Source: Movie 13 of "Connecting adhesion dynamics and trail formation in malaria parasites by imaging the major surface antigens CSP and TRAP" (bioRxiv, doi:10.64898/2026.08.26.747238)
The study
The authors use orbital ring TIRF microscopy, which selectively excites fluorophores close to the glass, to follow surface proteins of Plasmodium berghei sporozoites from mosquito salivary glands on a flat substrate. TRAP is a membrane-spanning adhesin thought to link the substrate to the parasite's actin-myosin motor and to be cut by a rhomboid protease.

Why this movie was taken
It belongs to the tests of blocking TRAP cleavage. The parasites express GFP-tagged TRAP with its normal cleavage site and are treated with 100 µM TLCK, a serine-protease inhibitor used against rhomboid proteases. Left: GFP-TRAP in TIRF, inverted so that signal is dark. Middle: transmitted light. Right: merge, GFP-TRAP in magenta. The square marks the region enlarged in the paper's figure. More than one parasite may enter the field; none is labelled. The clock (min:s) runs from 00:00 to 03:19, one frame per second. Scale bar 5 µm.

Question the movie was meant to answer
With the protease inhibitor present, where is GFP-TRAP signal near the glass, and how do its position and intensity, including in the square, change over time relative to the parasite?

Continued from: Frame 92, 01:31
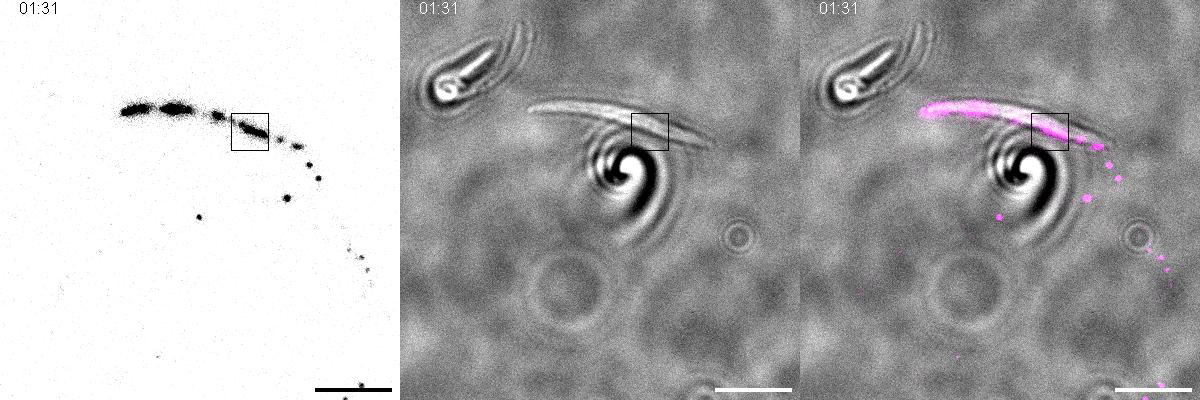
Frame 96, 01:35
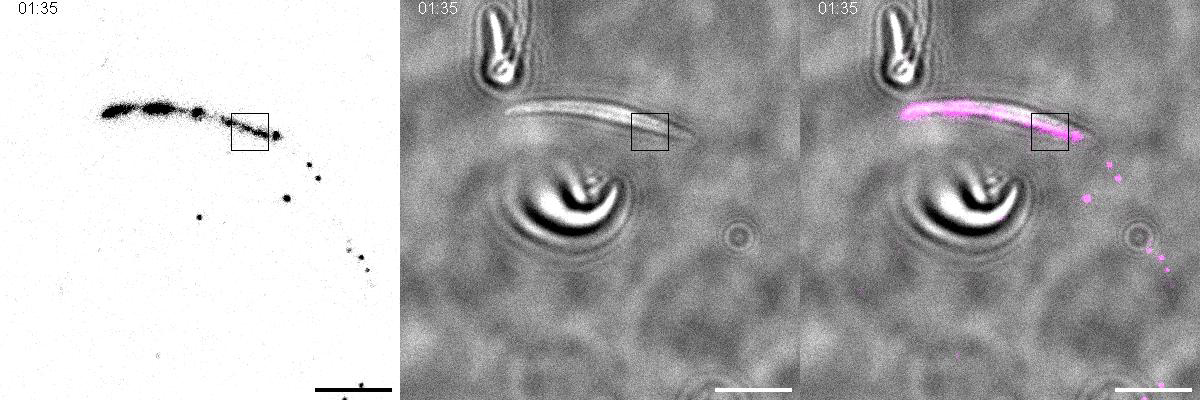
The glider slows almost to a stop, but as a whole cell rather than by being held at one end. Its tip advances about 1.3 µm over 4 seconds, mostly in the first 2 or 3, and barely moves in the last. Tail and rear TRAP spot keep pace, so the freed rear no longer drags. Similar slowdowns have reversed before, so this one is not yet evidence of a TLCK-induced stall.

The leading patches travel with the tip. In the square, the dense patch instead thins into a weaker chain that reaches forward as the cell passes. Any anchoring there was therefore brief or partial; membrane lifting could also explain the loss. The rear spot becomes compact and strong, but most TRAP remains in front. The shed spots stay fixed.

The tethered sporozoite swings away, passing over a stationary punctum without shifting it. The newcomer drifts or pivots close to the glider's tip without visible contact or TRAP signal, so it has not clearly caused the slowdown.

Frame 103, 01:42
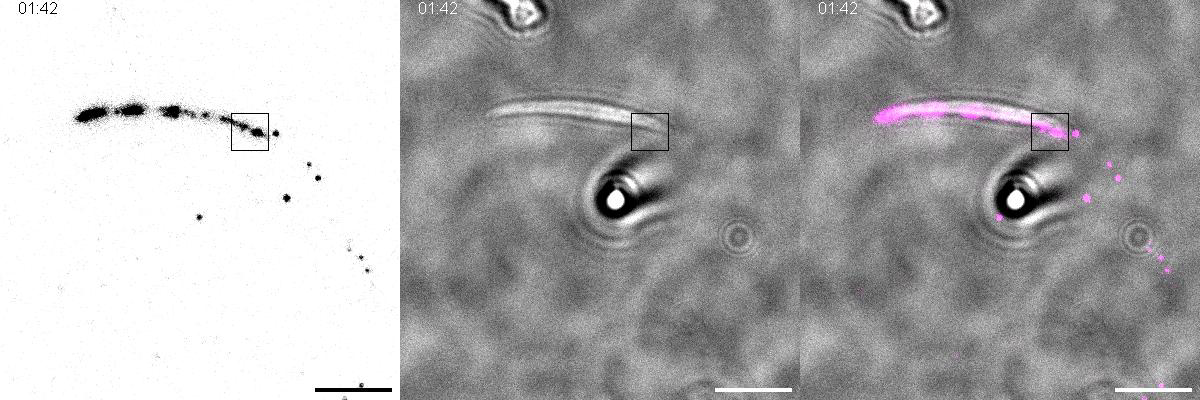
The glider has not stalled under TLCK but has dropped to a slow crawl. Its tip advances about 1.8 µm in 7 seconds (roughly 0.25 µm/s), fairly steadily, and the tail withdraws by a similar amount, so the cell is not visibly stretched or bent. Adhesions probably turn over more slowly now, but without the tension that bent the body earlier.

The compact rear TRAP spot, which had kept pace until 01:35, now stays on the glass just outside the square and separates as the tail leaves. It looks smaller once isolated, so some TRAP may have moved on with the cell. Residual cleavage and tearing remain possible.

The three front patches each move forward as far as the tip. The third grows denser, suggesting closer membrane contact or local TRAP clustering. In the square, the chain condenses into a denser patch near the tail that edges forward more slowly than the front patches, consistent with partial anchoring. This is a modest rear gain, with most TRAP still in the front half.

The newcomer withdraws from the tip, yet the slow crawl persists, which makes it an unlikely cause.

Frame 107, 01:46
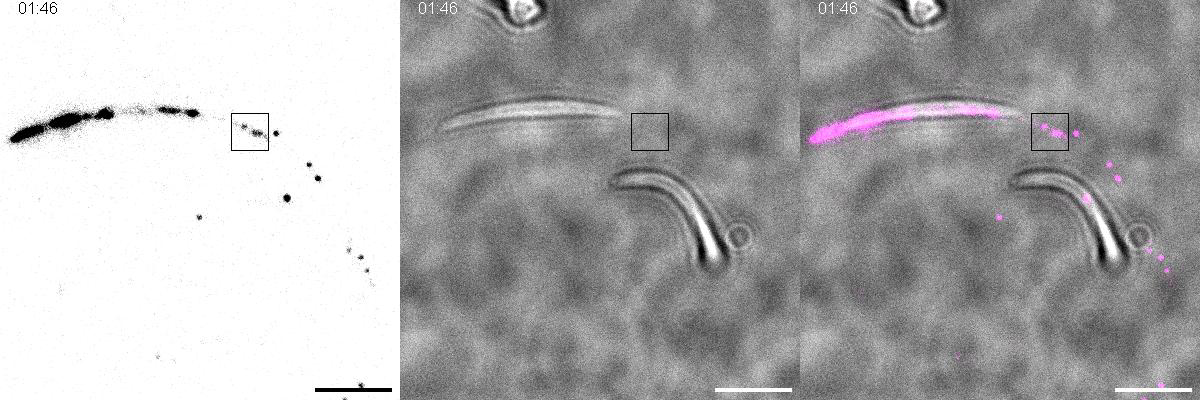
The glider breaks out of its crawl, so the slowing was temporary and TLCK has not stalled it. Its TRAP-marked tip advances about 0.9, 0.9 and 0.7 µm in the first three seconds, then jumps 2 µm in the fourth. The rear spot and front patches jump about as far, so the whole cell surges rather than springing back from a stretch. The transmitted image probably lags because it was exposed separately.

The recovery coincides with release in the square. There the TRAP signal, steady at about half its 01:20 peak from 01:34 to 01:41, falls between 01:42 and 01:45 as the tail's compact spot pulls out. A rear adhesion letting go, with the motors still pushing, would explain both the speeding up and the surge that follows. About a third of that steady signal stays as a few weak spots fixed on the glass, supporting partial anchoring: some TRAP is left, by cleavage or in torn membrane, and the rest goes with the cell. The front patches lengthen and nearly join while mid-body contact thins, so TRAP remains concentrated forward, without rear build-up.

The tethered sporozoite swings flat, still without TRAP contact.

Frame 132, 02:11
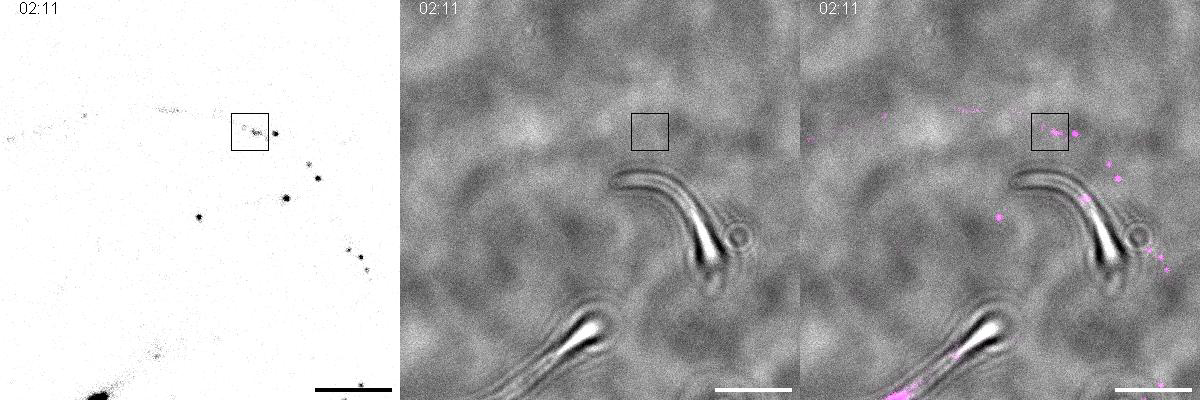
The glider extends its surge and leaves the field, so TLCK has not stalled it. Its rear TRAP spot covers about 9 µm by 01:50 (roughly 2.3 µm/s on average), then about 3 µm more by 01:54, near 0.75 µm/s. Losing a rear adhesion probably allowed the burst, with new grip then slowing the cell. The last few micrometres of the cell now carry dense TRAP. This could be rearward gathering or closer contact there; with the front out of view, rear build-up relative to the front cannot be judged.

Behind the tail, the glider leaves a faint, broken TRAP trail that stays fixed and fades by 02:11. One fragment marks where its rear TRAP lay at 01:46, suggesting adhesion-linked deposition by cleavage or tearing. The square keeps its weak spots in place for 25 seconds without a cell, so this TRAP was left on the glass. The spots dim to about half over that time, by detachment or bleaching.

The tethered sporozoite has largely stopped swinging, yet gains no TRAP contact. A TRAP-rich sporozoite enters from below, one end raised; it could be the same glider or another.

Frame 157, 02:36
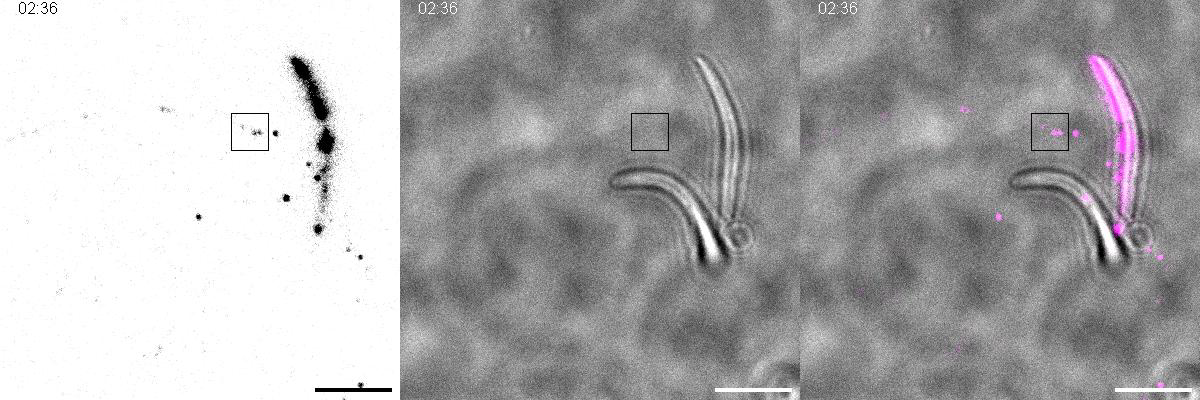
The incoming sporozoite climbs over the tethered one, and its grip on the glass passes from rear to front. Until 02:19 only its rear half shows TRAP, yet the raised tip advances at roughly 1.3-1.8 µm/s on average. If visible TRAP marks the contacts, rear contact alone can sustain rapid gliding, and the raised end noted at 02:11 is its front. At 02:21 the front lands with a dense TRAP patch, and by 02:22 the rear loses its signal as it lifts over the obstacle. Progress then falls to about 0.3 µm/s, and that patch lengthens forward while its rear edge barely moves, consistent with a briefly holding front adhesion.

By 02:32 the whole body settles and TRAP contact appears along its length, too fast and too widespread to need new TRAP delivery. The cell then moves at about 0.7 µm/s, with the patches and the gap between them keeping pace at first. TRAP stays densest in the front half, with one compact rear spot, so TLCK again produces no clear rear build-up.

The path passes outside the square, whose weak shed spots persist. The tethered cell stays put without detectable TRAP contact.

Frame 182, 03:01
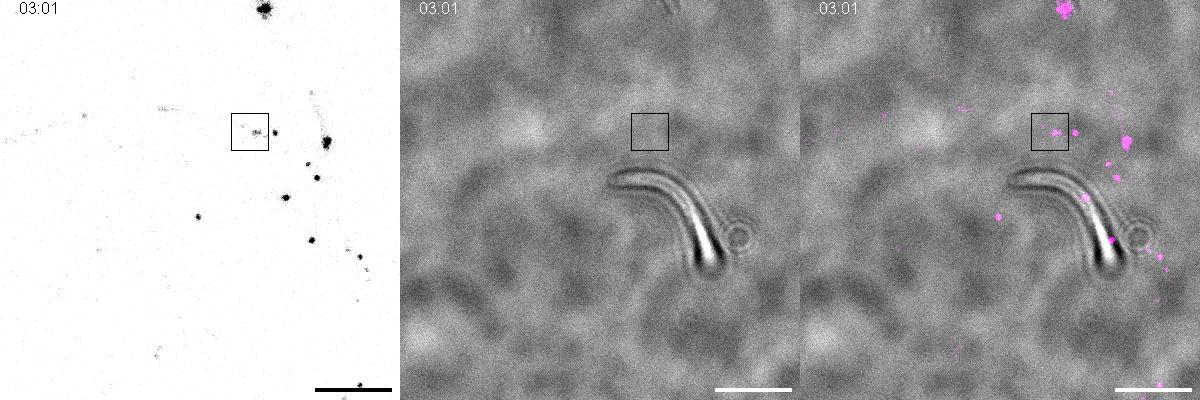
The sporozoite now glides over a TRAP patch that holds to the glass, so the adhesion passes from mid-body to the tail and is left behind. From 02:36 this dense patch stays put while the patches ahead and the rear spot advance with the cell at about 0.3 µm/s. The cell then speeds up to roughly 1.2 µm/s, and the patch is at its tail by 02:48. This is the movie's clearest rearward adhesion, as expected if motors push the cell past substrate-bound TRAP. The remaining deposit is larger than earlier ones and followed by a faint trail. Release thus still occurs with TLCK, by residual cleavage or membrane tearing.

The tail slows to 0.4-0.5 µm/s, then advances about 4 µm by 03:01, ending near another dense patch that barely shifts from 02:53, perhaps a second anchored adhesion.

The glider also leaves a compact TRAP spot close to the tethered sporozoite's anchored end. It appears at 02:37, slightly under 1 µm behind where the tail spot had just been, on the stretch the tail has just left, and then stays fixed. It is therefore most likely the passing cell's material, perhaps membrane drawn out behind the tail and collapsed onto the glass, rather than a contact of the tethered cell. The square keeps its weak shed spots.

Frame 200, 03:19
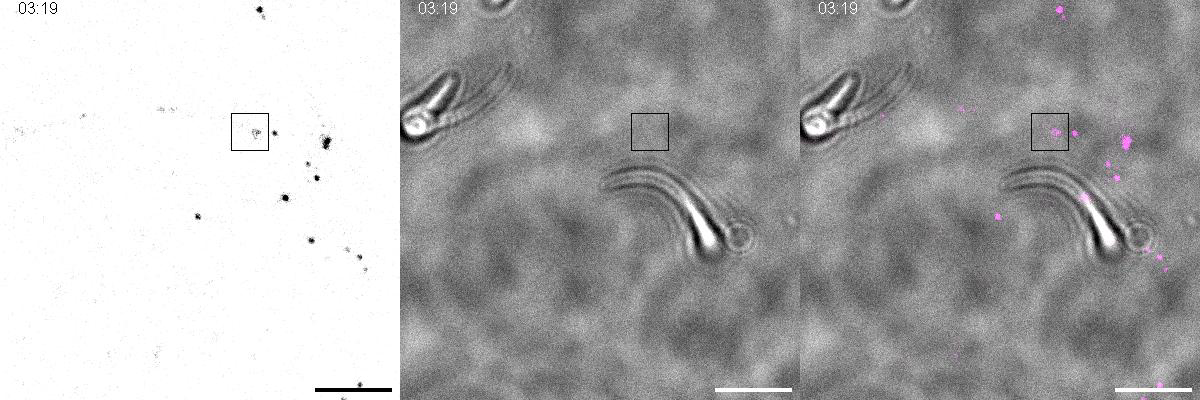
The sporozoite pulls its tail off the second dense TRAP patch and glides out of view by 03:04. A much smaller TRAP spot stays on the glass there through 03:19, so the adhesion was partly anchored. Most of its signal probably left with the cell or lifted out of the evanescent field. The remainder again fits residual cleavage or membrane tearing.

The faint trail behind the larger deposit fades, while the compact deposits last. The square still holds weak TRAP spots more than 90 seconds after its parasite left, at about a third of their level when the tail pulled away, showing that shed material can cling to the glass while slowly dimming.

The tethered sporozoite's anchored end shifts about 1 µm as the body tilts, yet the TRAP spot beneath it does not move, as expected for the glider's deposit. At least one more sporozoite arrives from about 03:07, standing partly on end without TRAP contact.

Overall, gliding and TRAP deposition continue in TLCK without sustained rear build-up. Deposition alone does not prove that cleavage continues, because torn-off membrane could carry uncut TRAP; judging partial inhibition needs matched untreated cells and a cleavage readout.

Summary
Sporozoites glide when motors drive substrate-bound adhesins rearward; in the standard model, rhomboid cleavage then releases spent TRAP. In TLCK, one parasite glided away by about 00:08, leaving a faint TRAP streak. Another, possibly the same cell, entered by 00:38 and moved at about 0.25-1 µm/s with repeated slowdowns. Its TRAP patches mostly travelled with the body. At 01:09-01:16 its middle lifted and it bent as the rear outpaced the front; by 01:19-01:22 it relaxed and resumed coordinated gliding. Its tail stuck and broke free at 01:28-01:31. After a crawl (01:42), it sped up as its rear left the square, surged from 01:46 at about 2.3 µm/s and left the field, shedding TRAP spots. From 02:11 a TRAP-rich sporozoite entered and climbed over a tethered one. It slid over a fixed TRAP patch that was left as a large deposit at its tail (02:48), and left a smaller remnant on departing by 03:04. The tethered parasite swung for much of the movie without clear TRAP contact; the spot near its anchored end came from the passing glider (02:37).

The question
The movie answers this clearly for position, only partly for inhibition. Near the glass, GFP-TRAP forms uneven patches, densest in the front half (01:03, 01:22, 01:42). Most advance with the parasite, so many may be internal microneme stores rather than adhesions; patches that stay put as the cell passes (01:31, 02:36-02:48) are the better adhesion candidates. The square is at baseline until the leading patch enters at 01:09, peaks at 01:20-01:21 as successive patches pass, and holds about half that signal from 01:34 to 01:41. It falls over 01:42-01:45 as the tail leaves. About a third of the steady signal remains as fixed spots, which halve by 02:11 and are still faintly present at 03:19. Sustained rear build-up is absent. TRAP deposition persists, but it could be cleaved TRAP or uncut TRAP in membrane fragments. Speed does not settle it either: GFP-TRAP parasites in the study's movies from before the inhibitor tests range from roughly 0.6 to over 3 µm/s and also leave fixed fragments. Without matched untreated cells or a cleavage readout, partial inhibition cannot be judged.

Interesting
1. The cell sticks, bends and breaks free at its tail, and speeds up just as the square's rear patch is released. TRAP cleavage-site mutants glide at about 0.5 µm/s, bend, and stick at the rear (PMC3406075), so this may be a partial version of the same defect. Moderately sure of the mechanics, unsure of TLCK's role. Comparing untreated and uncleavable-TRAP parasites, with traction measurements, would test it.
2. The incoming parasite glides at 1.3-1.8 µm/s with only its rear half showing TRAP near the glass (02:11-02:19). Rear contact may suffice for fast gliding, and fewer grips may mean less drag. Moderately sure; tracking contact area against speed in many cells, with traction-force microscopy, would test it.
3. TRAP patches keep their order while moving with the body, yet can fade and return within seconds. Micronemes gather toward the apical end (PMC4948853), so rising and falling of the body over the glass could hide and reveal internal TRAP. Sure of the movement, unsure of the cause. A label restricted to surface TRAP, plus a uniform membrane dye in TIRF, would separate stores, contact and clustering.

